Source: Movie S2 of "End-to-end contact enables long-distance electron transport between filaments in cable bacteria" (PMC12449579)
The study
The authors enrich cable bacteria (long multicellular filaments, Candidatus Electronema) from freshwater river sediment. They film living filaments in a microchamber slide to look for any interactions between separate filaments. The slide has a sediment chamber (sulfide source) and an air chamber (oxygen source) 5 mm apart, joined by a water layer about 90 µm thick under a coverslip.

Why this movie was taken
It is one of the time-lapse recordings of filament movement in the gap between the chambers; about 2 h were recorded daily on an optical microscope. The filaments are unlabelled and no fluorescent marker is described for these recordings; hue, saturation and contrast were adjusted for clarity, so the blue colour reports nothing biological. It is a single field of view. The left side is nearer the sediment (arrow labelled Sulfide), the right side nearer the air chamber (arrow labelled Oxygen). Yellow arrows drawn on the opening frame mark filaments of interest. Scale bar 50 µm. The frame interval is not stated and no clock is printed.

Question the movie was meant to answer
How do individual filaments move between the sulfide and oxygen sides, and how do they behave relative to one another?

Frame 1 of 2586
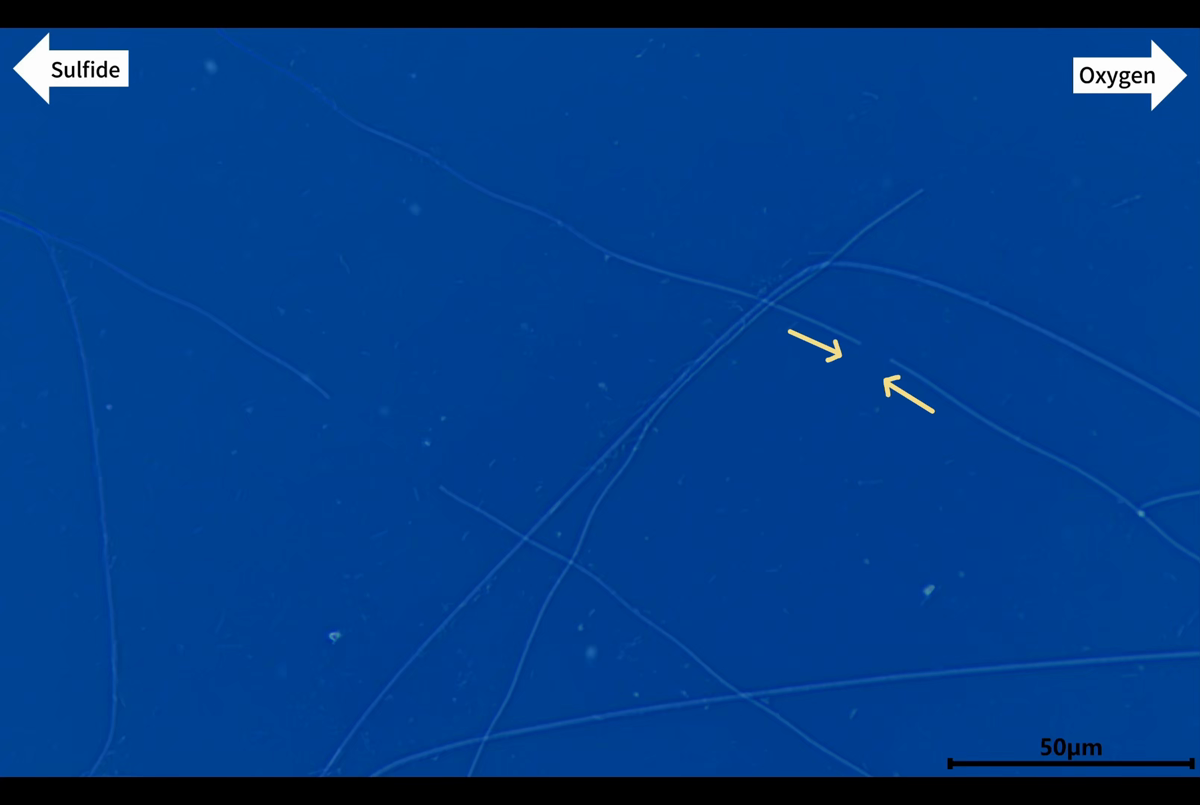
Cable bacteria are chains of hundreds to thousands of cells that share one outer envelope, and here several living filaments lie in the thin water layer between sulfide and oxygen. From other work, conductive fibres running the length of that envelope carry electrons from cells that oxidise sulfide to cells that reduce oxygen, so distant cells of one filament share a single metabolism. Filaments also glide, probably by secreting slime, and can reposition themselves along the chemical gradients. The movie tests how they move between the two sides and whether they respond to one another.

At the start, most filaments run beyond the field, so their full length and their contact with either chamber cannot be judged. Several cross, and two run closely side by side before diverging, one ending in a free tip toward the oxygen side. The marked pair has free ends facing each other about 7 µm apart and nearly in line, one filament extending back toward sulfide and the other toward oxygen. They could be separate filaments approaching each other or two pieces of a recently broken one; the arrows suggest approach, but a single frame cannot show movement. Crossing or lying alongside also does not show that filaments are attached or electrically connected.

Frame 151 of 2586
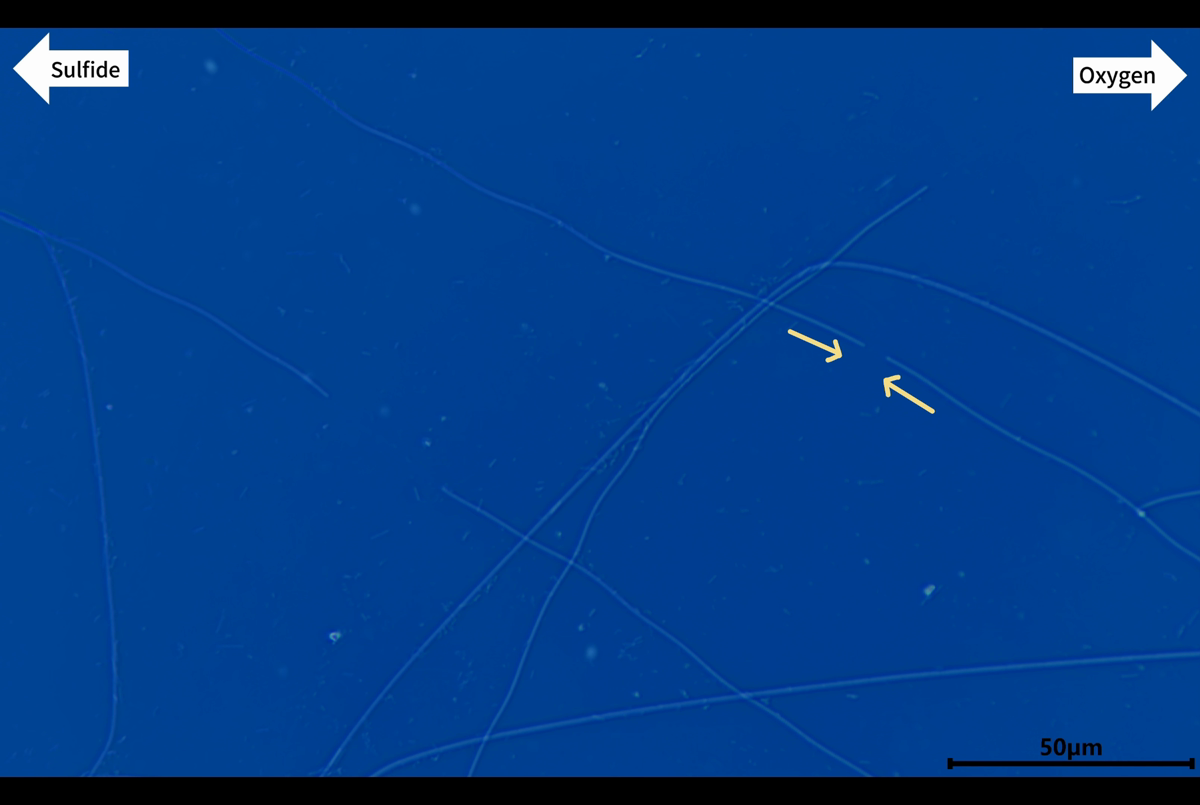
The two marked filaments are slowly gliding toward each other, which supports approach over a pair of fragments pulling apart. The sulfide-side tip advances toward oxygen and the oxygen-side tip toward sulfide, each by a little under 1 µm, narrowing their gap from about 7 to 5 µm. Whether they were once one filament remains open.

Elsewhere, the free tip of the closely paired filaments extends by a similar distance toward oxygen, while the free end near the middle of the field seems to withdraw slightly along its own line. Because the filaments move in different directions while nearby particles stay put, bulk flow is an unlikely cause. Elongation by cell division could push a tip forward, but cannot explain a retreating one, so gliding is the better reading. The bends hardly change, suggesting that each filament slides along its own path, probably on secreted slime. Nothing yet shows that the marked tips sense each other; they may simply share a track.

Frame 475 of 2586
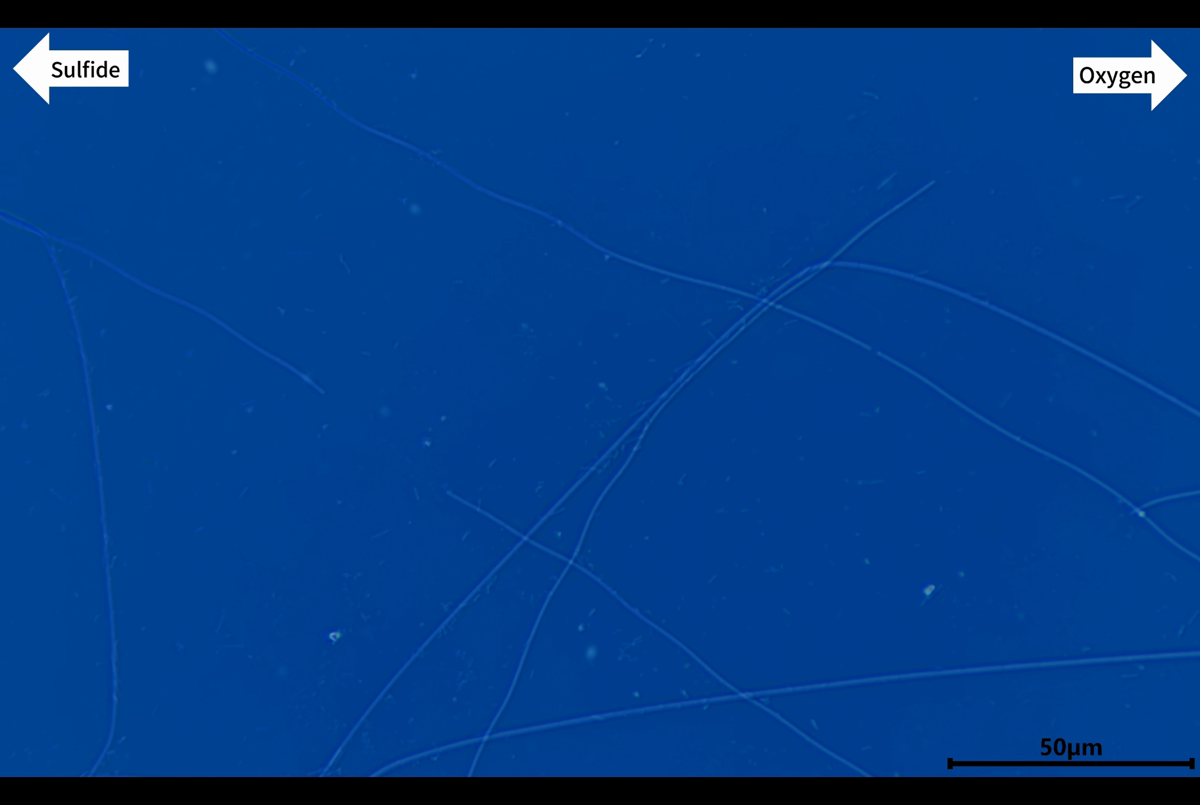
The marked filaments have brought their ends almost together, with both partners moving. The sulfide-side tip glides about 1.5 µm toward oxygen and its counterpart about 2 µm toward sulfide, shrinking the gap from 5 µm to roughly 1.4 µm. A narrow break therefore remains, so neither contact nor a shared envelope or electrical connection is shown.

The closing rate per frame is about the same as before, so there is no clear burst of speed that would suggest attraction at short range. The tips stay closely aligned, which fits following a common path, perhaps an existing slime trail, though tip-to-tip sensing remains possible.

Other filaments keep their own directions: the paired filaments' free tip advances about 2 µm toward oxygen, while the mid-field end and another free end nearer sulfide each retreat about 1 µm. At the oxygen-side edge, the end of a further filament slips across the marked oxygen-side filament and emerges on its far flank. Filaments can thus cross one another without stopping, and there is no collective migration toward one side.

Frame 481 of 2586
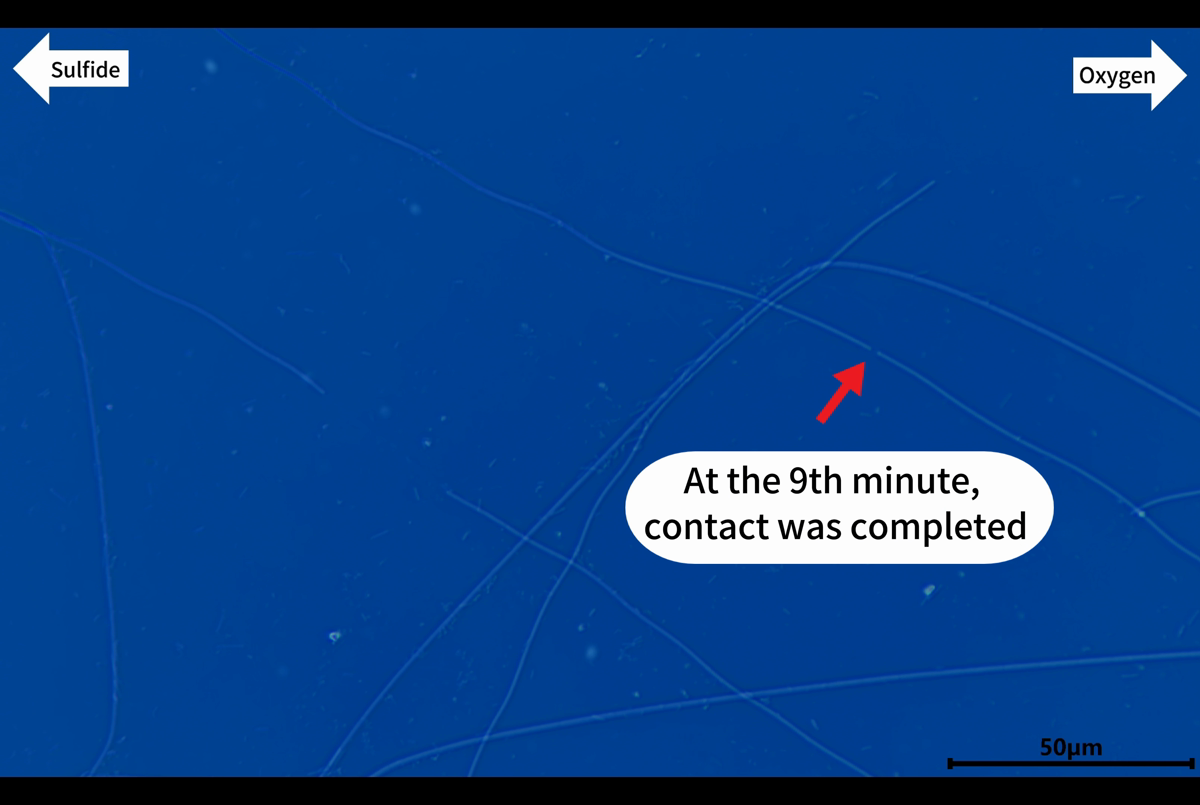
The two filaments have reached what the authors mark as completed contact at the 9th minute, but no new movement is visible over these few frames. A narrow break of about 1.4 µm still separates the facing ends. The end cells may touch through a rounded or poorly contrasted tip, or through slime, which would be invisible here. The frames therefore support end-to-end meeting, not a fused envelope or joined conductive fibres.

If the 9 minutes are reached just as the caption appears, and count from the opening frame, the gap closed at roughly 0.6 µm per minute, or about 0.3 µm per minute for each filament; if the moment falls later in the caption, the true rates are somewhat higher. Either is far slower than the gliding of around 0.5 µm per second reported in other work, so these filaments are creeping, perhaps held back by drag along their length. Whether they stay together, bypass one another or reverse will be a better test of interaction than the meeting itself.

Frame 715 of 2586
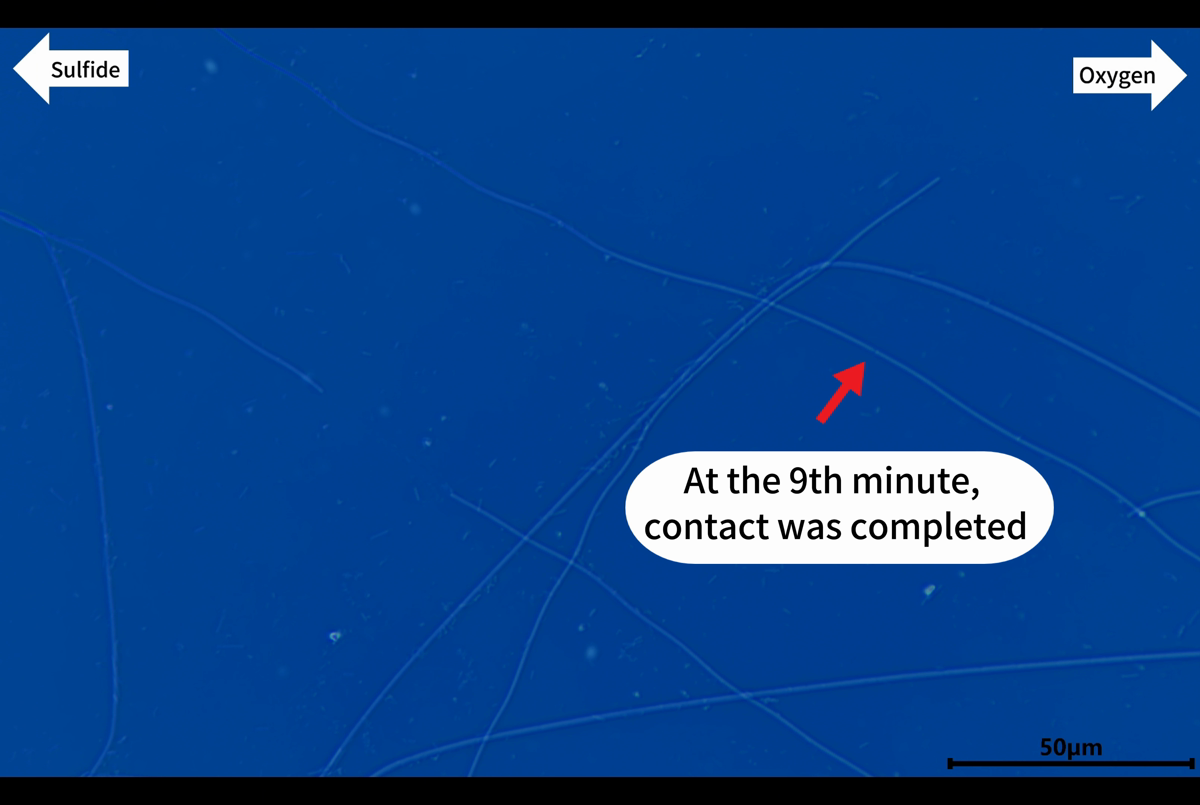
The two marked filaments now meet end to end: the last 1.4 µm between their tips closes, leaving only a shallow dip in contrast where the end cells face each other. Visible contact therefore comes while the authors' caption is showing rather than at its start. The end cells probably abut, since the line shows no thickening or doubling; a shared envelope or electron transfer between them remains unproven.

If the earlier time scale holds, this interval lasts about 4 minutes. At their former closing rate the filaments would have covered about 2.5 µm, more than the gap, yet neither slides past the other and no buckle appears. Both slow as they meet: the sulfide-side tip gains only about 0.9 µm and the oxygen-side tip about 0.5 µm. This could be mechanical resistance at the junction or a loss of drive in one or both filaments.

Meanwhile, the paired filaments' free tip advances about another 1 µm toward oxygen, and the mid-field and sulfide-side ends retreat by under 1 µm. Gliding thus continues elsewhere, making a general loss of motility an unlikely reason for the slowing.

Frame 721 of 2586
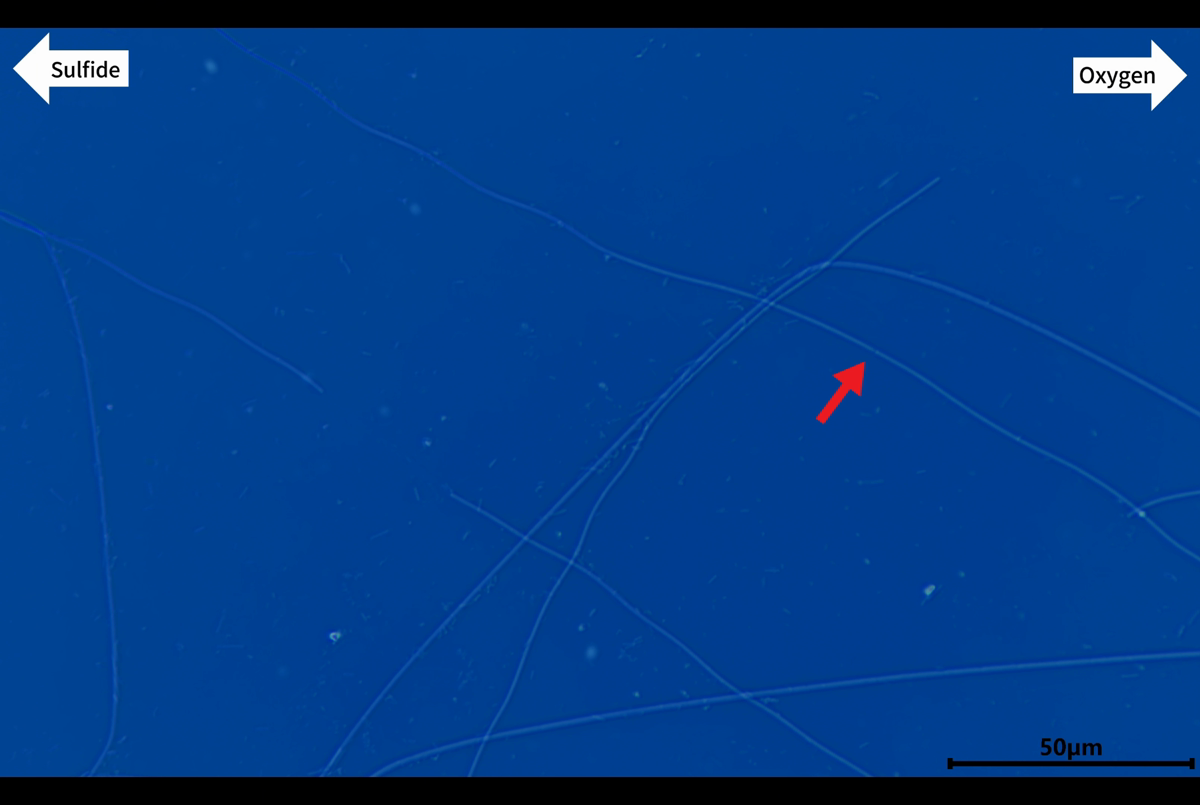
The two filaments stay end to end, with no new gap, side-slip or buckle where they meet; nothing visibly moves elsewhere either. If the earlier time scale holds, this interval lasts only about 7 seconds, in which their former closing speed would have carried them less than 0.1 µm. The stillness is therefore expected and does not test whether they have stopped, stuck together or are still creeping.

The small bright spot at the meeting site is the tip of the oxygen-side filament, which has looked brighter than the rest of that filament since before contact. It marks which end cell lies where, and next to it a shallow dip in contrast still separates the two filaments. The water beside the junction, which the caption had covered, contains no other filament that might be pushing or guiding the pair. Whether the two later move as one unit or separate remains the more telling test of a lasting attachment.

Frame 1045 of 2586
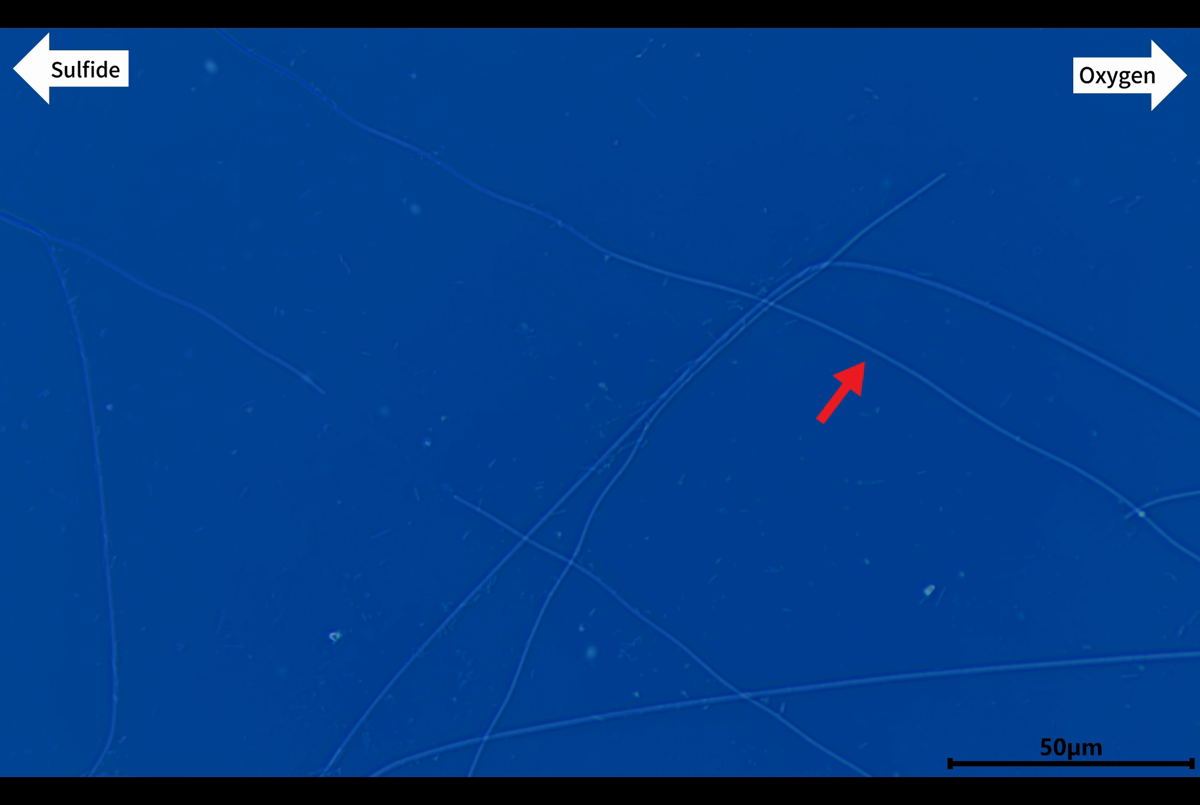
The joined filaments are no longer at a fixed meeting point: their junction has begun to slide toward sulfide, by about 0.7 µm, with the bright tip of the oxygen-side filament moving along with it. The oxygen-side filament thus keeps gliding in its old direction, while the sulfide-side filament has stopped advancing and gives way. It may be pushed back by its partner, or may itself be reversing. The line stays single, with no thickening, bulge or buckle at the junction, so end-to-end pushing or following explains this better than the two sliding over each other. Electrical coupling remains untested.

Other filaments creep on: the paired filaments' free tip advances about 1.5 µm toward oxygen, and the mid-field end withdraws about 1 µm. The free end nearer sulfide, previously retreating, turns and moves about 0.7 µm back toward oxygen. At the oxygen-side edge, the filament that crossed the marked one extends a little farther past it, to about 3 µm, and then stops. Direction therefore also changes in a filament with no visible partner at its tip.

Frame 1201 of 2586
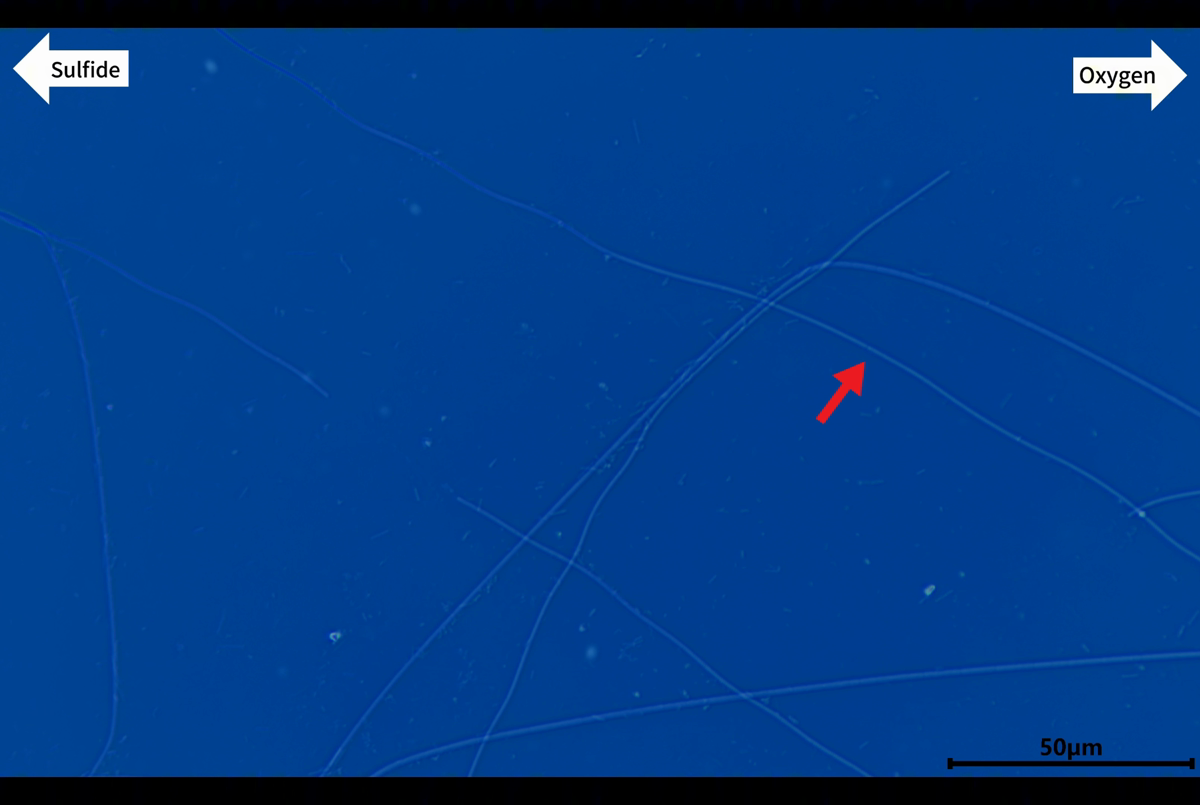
The joined filaments slide together toward sulfide: their junction and the bright tip of the oxygen-side filament both shift by about 1 µm along the common path, while particles nearby stay put. Fine texture along the sulfide-side filament, well away from its tip, shifts the same way, so the whole filament has reversed while still touching its partner. The oxygen-side filament has not; it keeps its original direction and follows, or pushes. No gap or doubling is visible, only the shallow dip between the end cells. Shared movement does not prove attachment, because two filaments gliding the same way at the same speed would look alike.

The free end nearer sulfide sustains its reversal, advancing about 1 µm toward oxygen. Reversing without a turn suggests the cells can switch gliding direction together; in other work cable bacteria change direction instantaneously (PMC7071850), although how they coordinate is unknown. The paired filaments' tip also advances about 1 µm toward oxygen, and the mid-field end withdraws by just under 1 µm in the same direction. The marked pair moves the opposite way, which argues against drift and against a common response to the gradients.

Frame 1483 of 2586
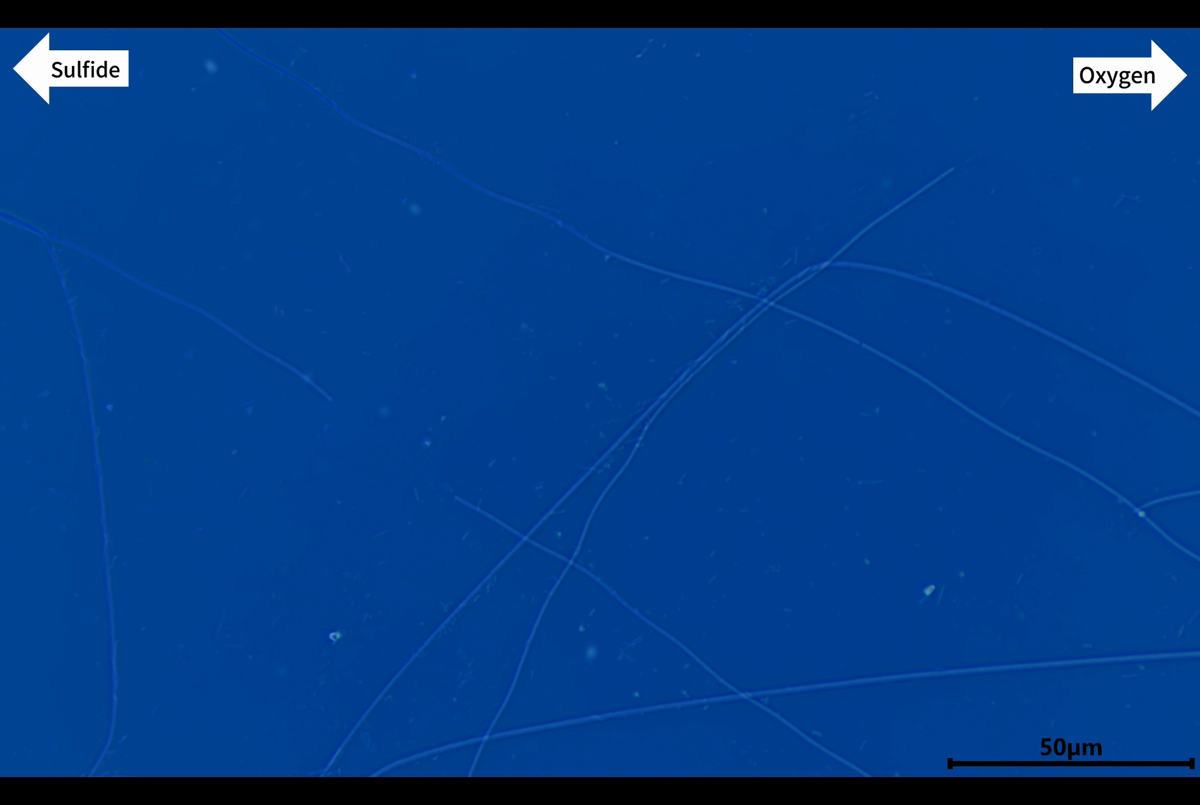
The joined filaments continue sliding toward sulfide and, late in this interval, start to part. The sulfide-side filament backs away faster than its partner follows, and the dip between them opens into a gap of about 0.6 µm. The oxygen-side filament is still moving toward sulfide, its bright tip shifting by about 1.3 µm, so separation begins with both filaments going the same way at different speeds. That rules out a pair at rest or locked together, and shows that the sulfide-side filament is gliding under its own power by now rather than being pushed. The gap opens gradually, without snap or recoil. Apparent contact without a resolvable gap lasted roughly 12 minutes on the earlier time scale.

Nearby, the paired filaments' tip and the free end nearer sulfide each glide a little over 1 µm toward oxygen. The mid-field end first stops withdrawing and then reverses, moving about 0.8 µm toward sulfide without any visible contact at its tip. The filament that crossed the marked one at the oxygen edge also reverses, drawing back about 1.5 µm. Switching direction is thus common here, and contact need not be its cause.

